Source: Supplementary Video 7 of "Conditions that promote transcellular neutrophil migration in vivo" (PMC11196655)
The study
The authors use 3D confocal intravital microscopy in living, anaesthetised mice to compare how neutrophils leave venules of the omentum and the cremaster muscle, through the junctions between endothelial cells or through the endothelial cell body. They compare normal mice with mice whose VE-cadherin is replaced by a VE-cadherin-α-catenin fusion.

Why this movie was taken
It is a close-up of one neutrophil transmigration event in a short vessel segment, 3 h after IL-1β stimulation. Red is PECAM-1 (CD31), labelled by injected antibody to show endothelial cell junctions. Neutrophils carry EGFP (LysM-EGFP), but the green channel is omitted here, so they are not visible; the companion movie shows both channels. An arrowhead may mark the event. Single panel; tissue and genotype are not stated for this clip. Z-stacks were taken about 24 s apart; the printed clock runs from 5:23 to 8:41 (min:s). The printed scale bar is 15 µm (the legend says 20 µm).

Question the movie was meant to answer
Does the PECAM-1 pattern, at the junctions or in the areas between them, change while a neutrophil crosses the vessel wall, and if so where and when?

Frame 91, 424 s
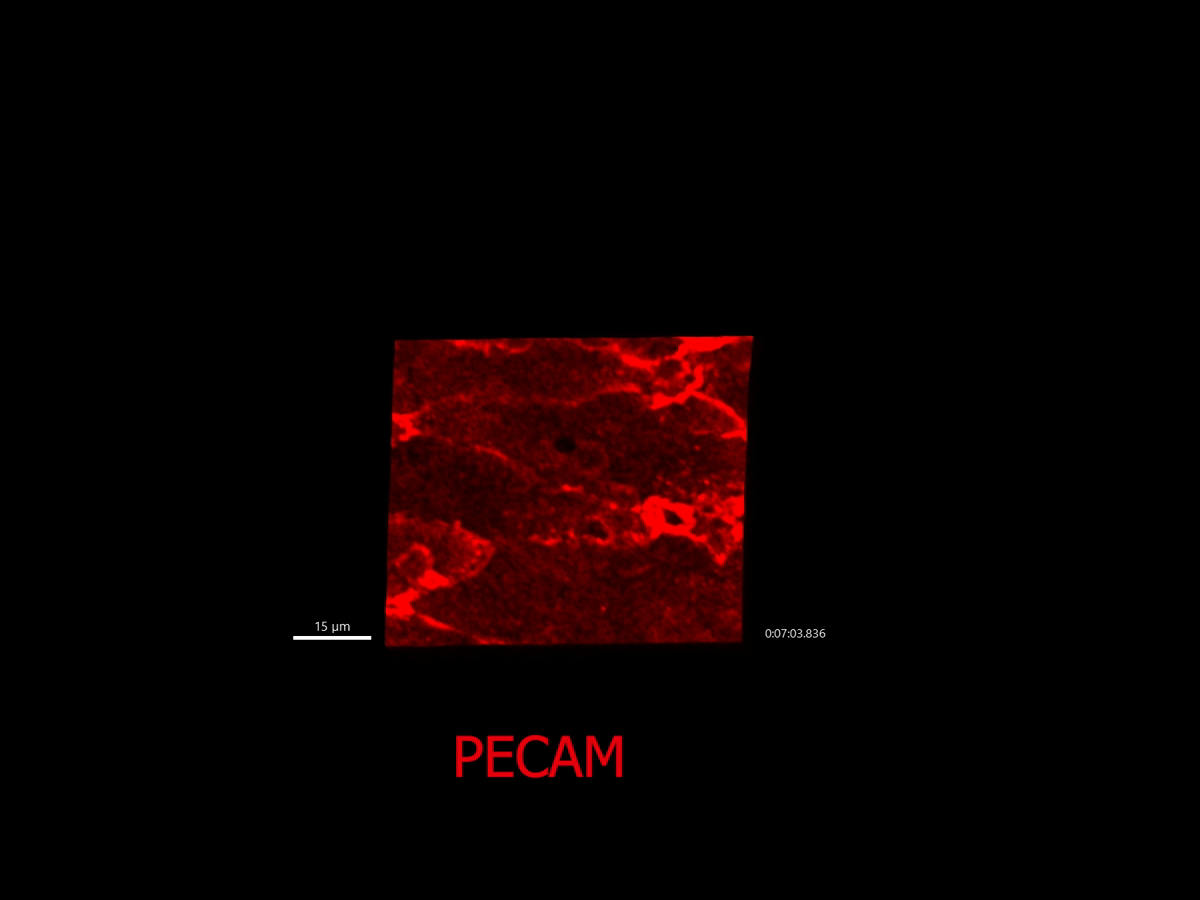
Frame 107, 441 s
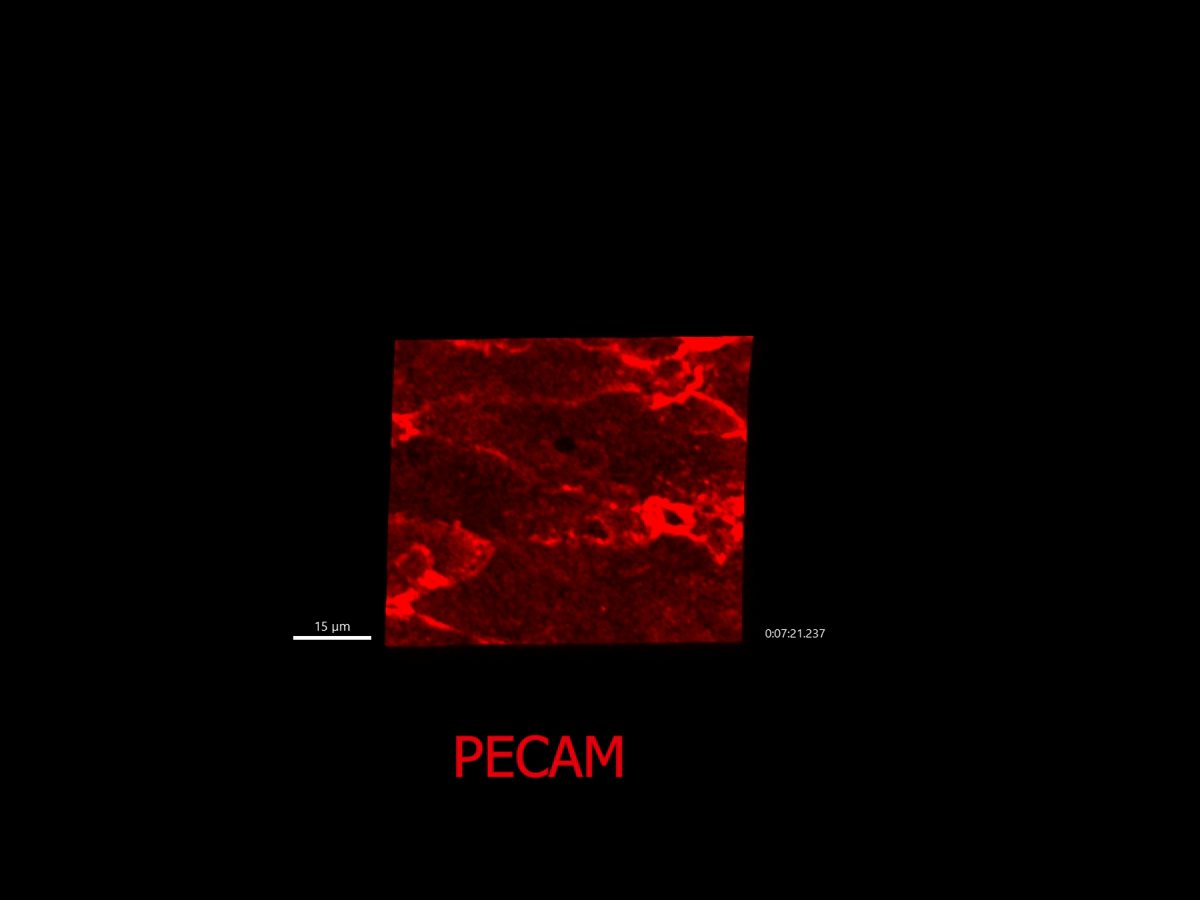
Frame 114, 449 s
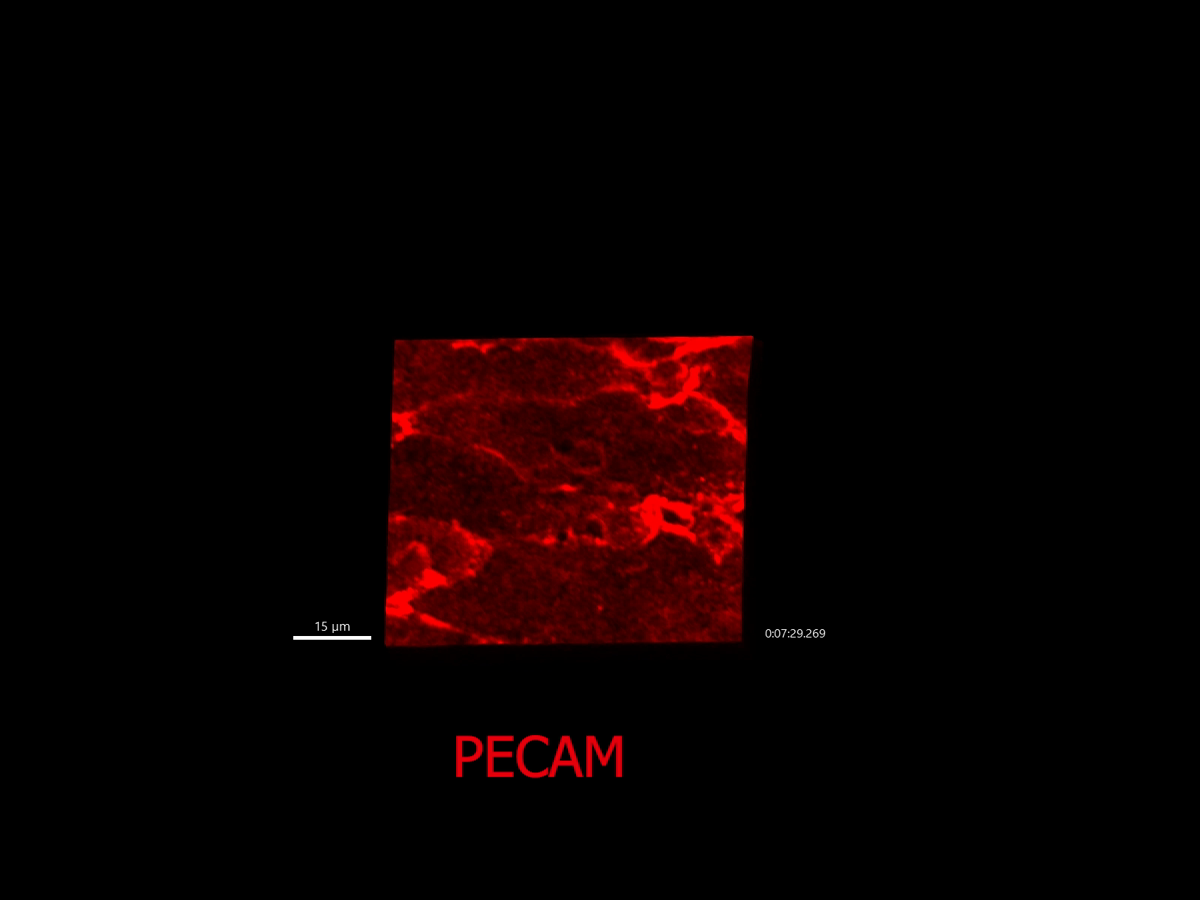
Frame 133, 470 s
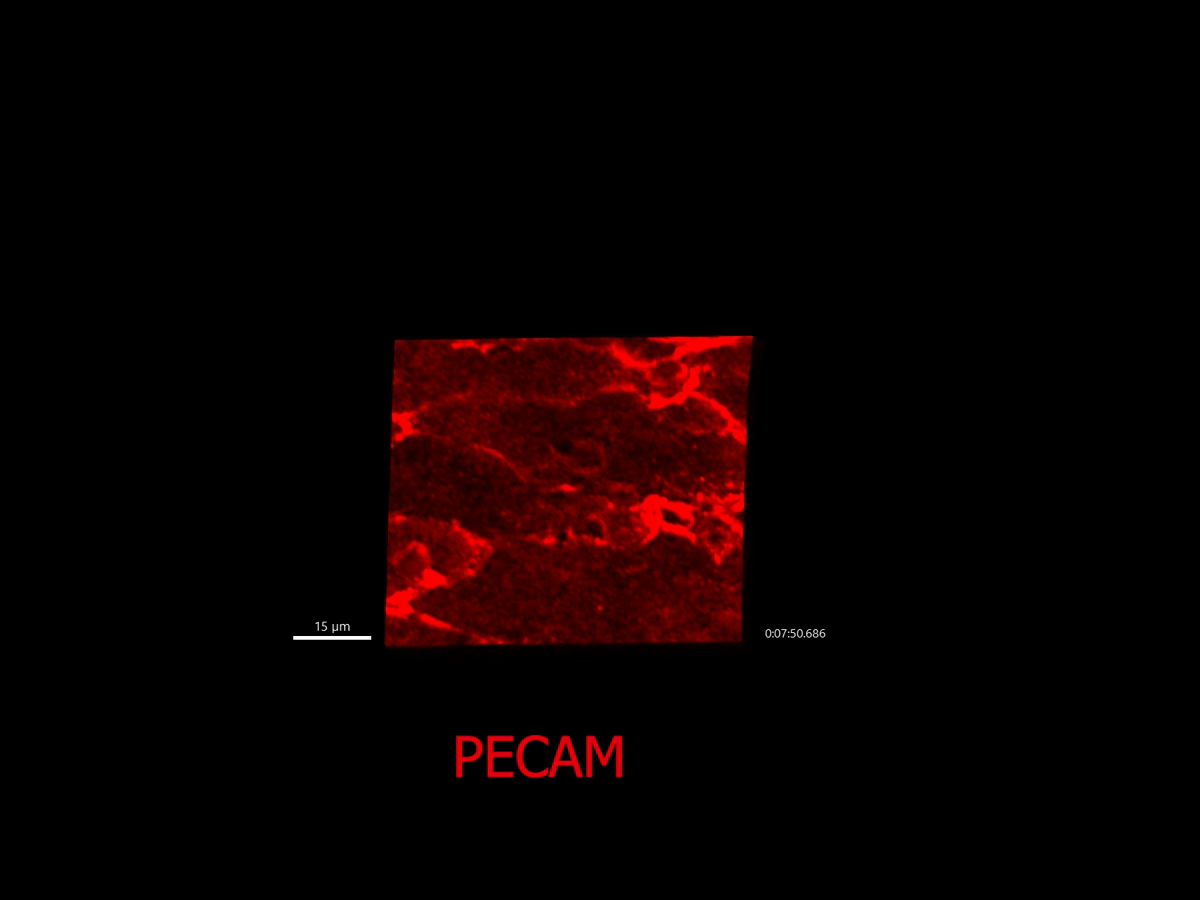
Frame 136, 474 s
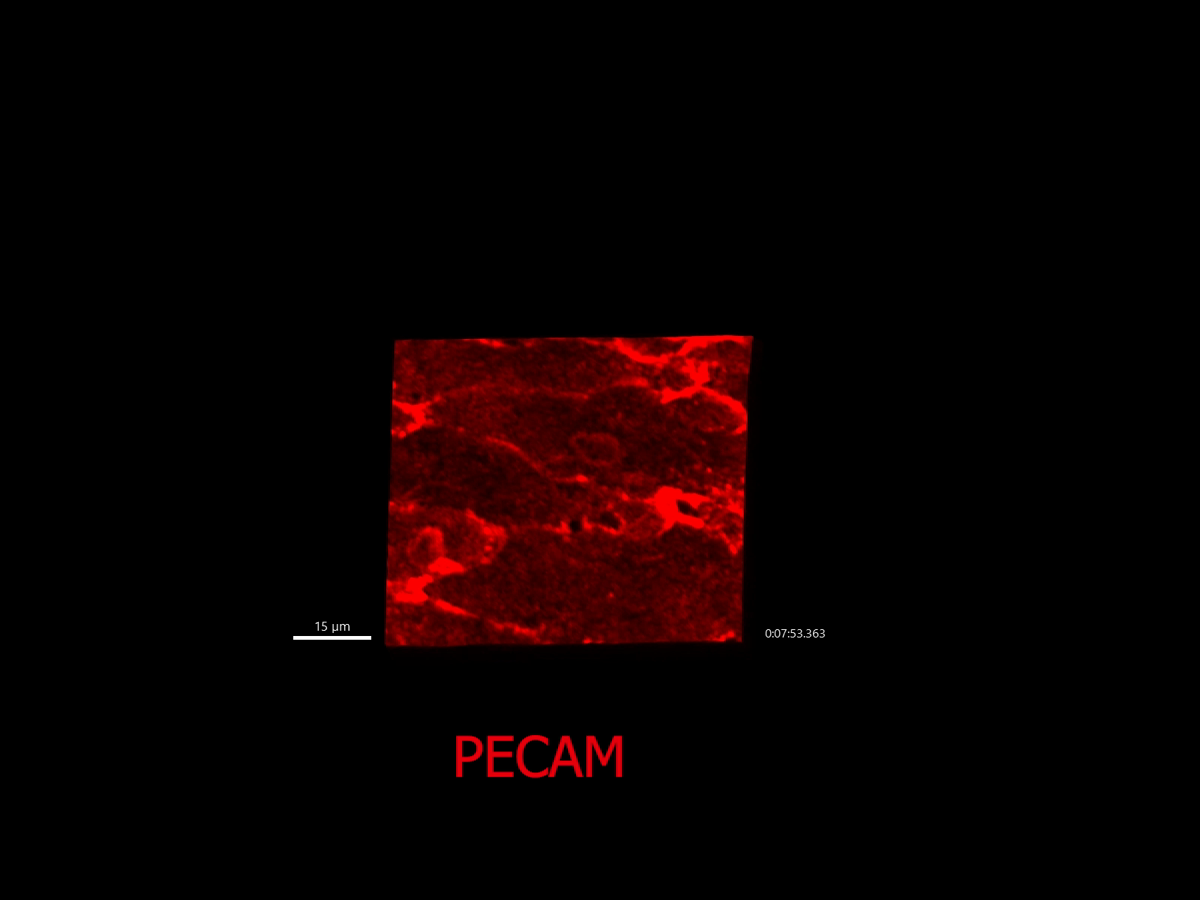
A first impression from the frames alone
A PECAM-1 loop forms beside the pore, closes as the pore closes, then collapses to a patch and a strand. A partial circle of 6–7 µm appears beside the open gap at 424 s, sharpens at 449 s, is a closed oval of about 9 by 6 µm at 474 s, a filled patch of about 6 by 4 µm at 499 s and a faint strand in the last stack. The loop is offset to one side of the pore rather than centred on it. Inference: the neutrophil body turns sideways after entering and stretches endothelial membrane over itself, as if briefly held between endothelium and basement membrane. The loop could be a readout of that stage. PECAM-1 on the neutrophil is an alternative source.

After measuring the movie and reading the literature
PECAM outlines the neutrophil beside its exit hole
In two filmed crossings, one through a vessel-lining cell and one between such cells, a faint PECAM-1 outline formed beside the hole around the part of the white blood cell that had passed through, and in the one crossing followed further it gave way to a bright patch as that cell left.

Two things remain untested: whether the loop lies under the endothelium, and whose PECAM-1 it is. The movies give no side view and no PECAM-1-deficient neutrophils.

A neutrophil leaving a venule crosses the endothelium, then the basement membrane and pericytes. This movie shows only PECAM-1; its companion shows the neutrophils as well, so I aligned the two.

The loop is real. There are eight stacks. A pore appears at 375 s, is widest at 399 s and is gone by 474 s. Two stacks, including 474 s, are displaced by about 3 µm or more. After correcting this, one fixed outline fits the loop in 3 of 3 stacks: rim 80, 88 and 83, against 60, 60 and 74 inside and 58, 60 and 62 outside. At 499 s the same place becomes a filled patch, 106 inside and 58 outside. The final 'strand' is one misplaced frame and should be dropped.

The loop surrounds the crossing neutrophil. At 399 s the neutrophil sits over the pore, with a small protrusion where the loop will form. Green then fills the loop, a knob remains in the pore at 449 s, and at 474 s the pore is shut with green in the oval. When the patch appears, green falls from 46 to 12 in the upper half of the loop but not in the lower half (61 to 69), where neighbours overlap. Departure is therefore likely but only partly shown. This supports the reader's idea that the body turns sideways after entering; its depth is inferred from the order of events.

Of 73 other green body-frames, none had a comparable rim, which favours endothelial PECAM-1. Against this, a ring with no green and no pore appears elsewhere at 399 s. So some blood cells may carry the label, and a ring alone does not mark this stage. Green at the loop site was also present earlier from other cells.

The loop repeats in 1 of 1 other close-up, through a junction: a partial loop grows to one side and persists as the pore shuts, with a rim of 60-63 against 44-50 at the end. That clip ends too soon to test for a patch. The total is two events for the loop and one for the patch.

The source paper prints both loops in Fig. 2, arrowed, without discussing them in the text read. The closest other paper shows neutrophils held under CD31-labelled endothelium beside the entry site. Endothelial domes are known but precede crossing. What may be new is the timed outline and the patch. Side views from the original stacks and PECAM-1-deficient neutrophils would settle depth and source.

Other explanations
1. Neutrophil PECAM-1 bound by injected antibody, about 35%. For: the GFP-negative ring in stack 4 looks like a labelled blood cell, and neutrophil PECAM-1 clusters during crossing in human cells. Against: 0 of 73 other GFP body-frames had such a rim, though faint luminal rims could be hidden by endothelial haze.
2. Luminal endothelial dome, about 12%. For: domes are published in both routes. Against: the pore precedes the loop, and GFP passes from pore to loop as the pore shrinks. Depth untested.
3. Unrelated overlapping cell or junction, about 5%. For: crowded field, other GFP at the site in stacks 1 and 3, the second ring. Against: fixed position over 3 stacks, GFP continuity with the pore, recurrence in a second event.
4. Drift, focus or splice. Drift is up to 3.7 µm but correction makes the loop more consistent, not less. Splice explains only frame 173.
5. Membrane stretched over the body versus PECAM-1 recruited there: not separable; a membrane seen edge-on in projection also gives a bright rim.

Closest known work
Nearest: PMC6456621 (opened, passages): two-photon and EM show neutrophil bodies lying under CD31-labelled endothelium beside the entry site, often for over 20 min. Same stage; the passages read give no PECAM loop sequence or patch.
PMC11196655 (source, opened): prints the loop in Fig. 2 without comment.
PMC6303217 and PMC9672103 (opened, passages): intravital CD31 imaging of entry pores and sub-endothelial crawling; no non-junctional PECAM outline in the passages read.
PMC2250804 (opened, passages): endothelial domes over adherent neutrophils before emigration; here the loop follows the pore.
PMC7888707 (opened, passages): PECAM-1 clustering on human neutrophils during crossing.
Left as possibly new: the timed PECAM outline in both routes (2 events) and the patch at its place (1 event).

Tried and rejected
First companion registration failed, redone. Overlays in a check saturated, redone. My earlier claim that GFP in the stack-7 outline halved from 57 to 28 was not drift-corrected and is withdrawn: corrected, it is 53 to 40 for the whole loop, with the upper half 46 to 12 and the lower half 61 to 69. My earlier drift figure of 2-4 px is also withdrawn. A first drift script failed. 'Collapse to a strand' rejected: one misplaced frame. 'Rings occur only at the pore' rejected. Searches found no paper describing the loop.

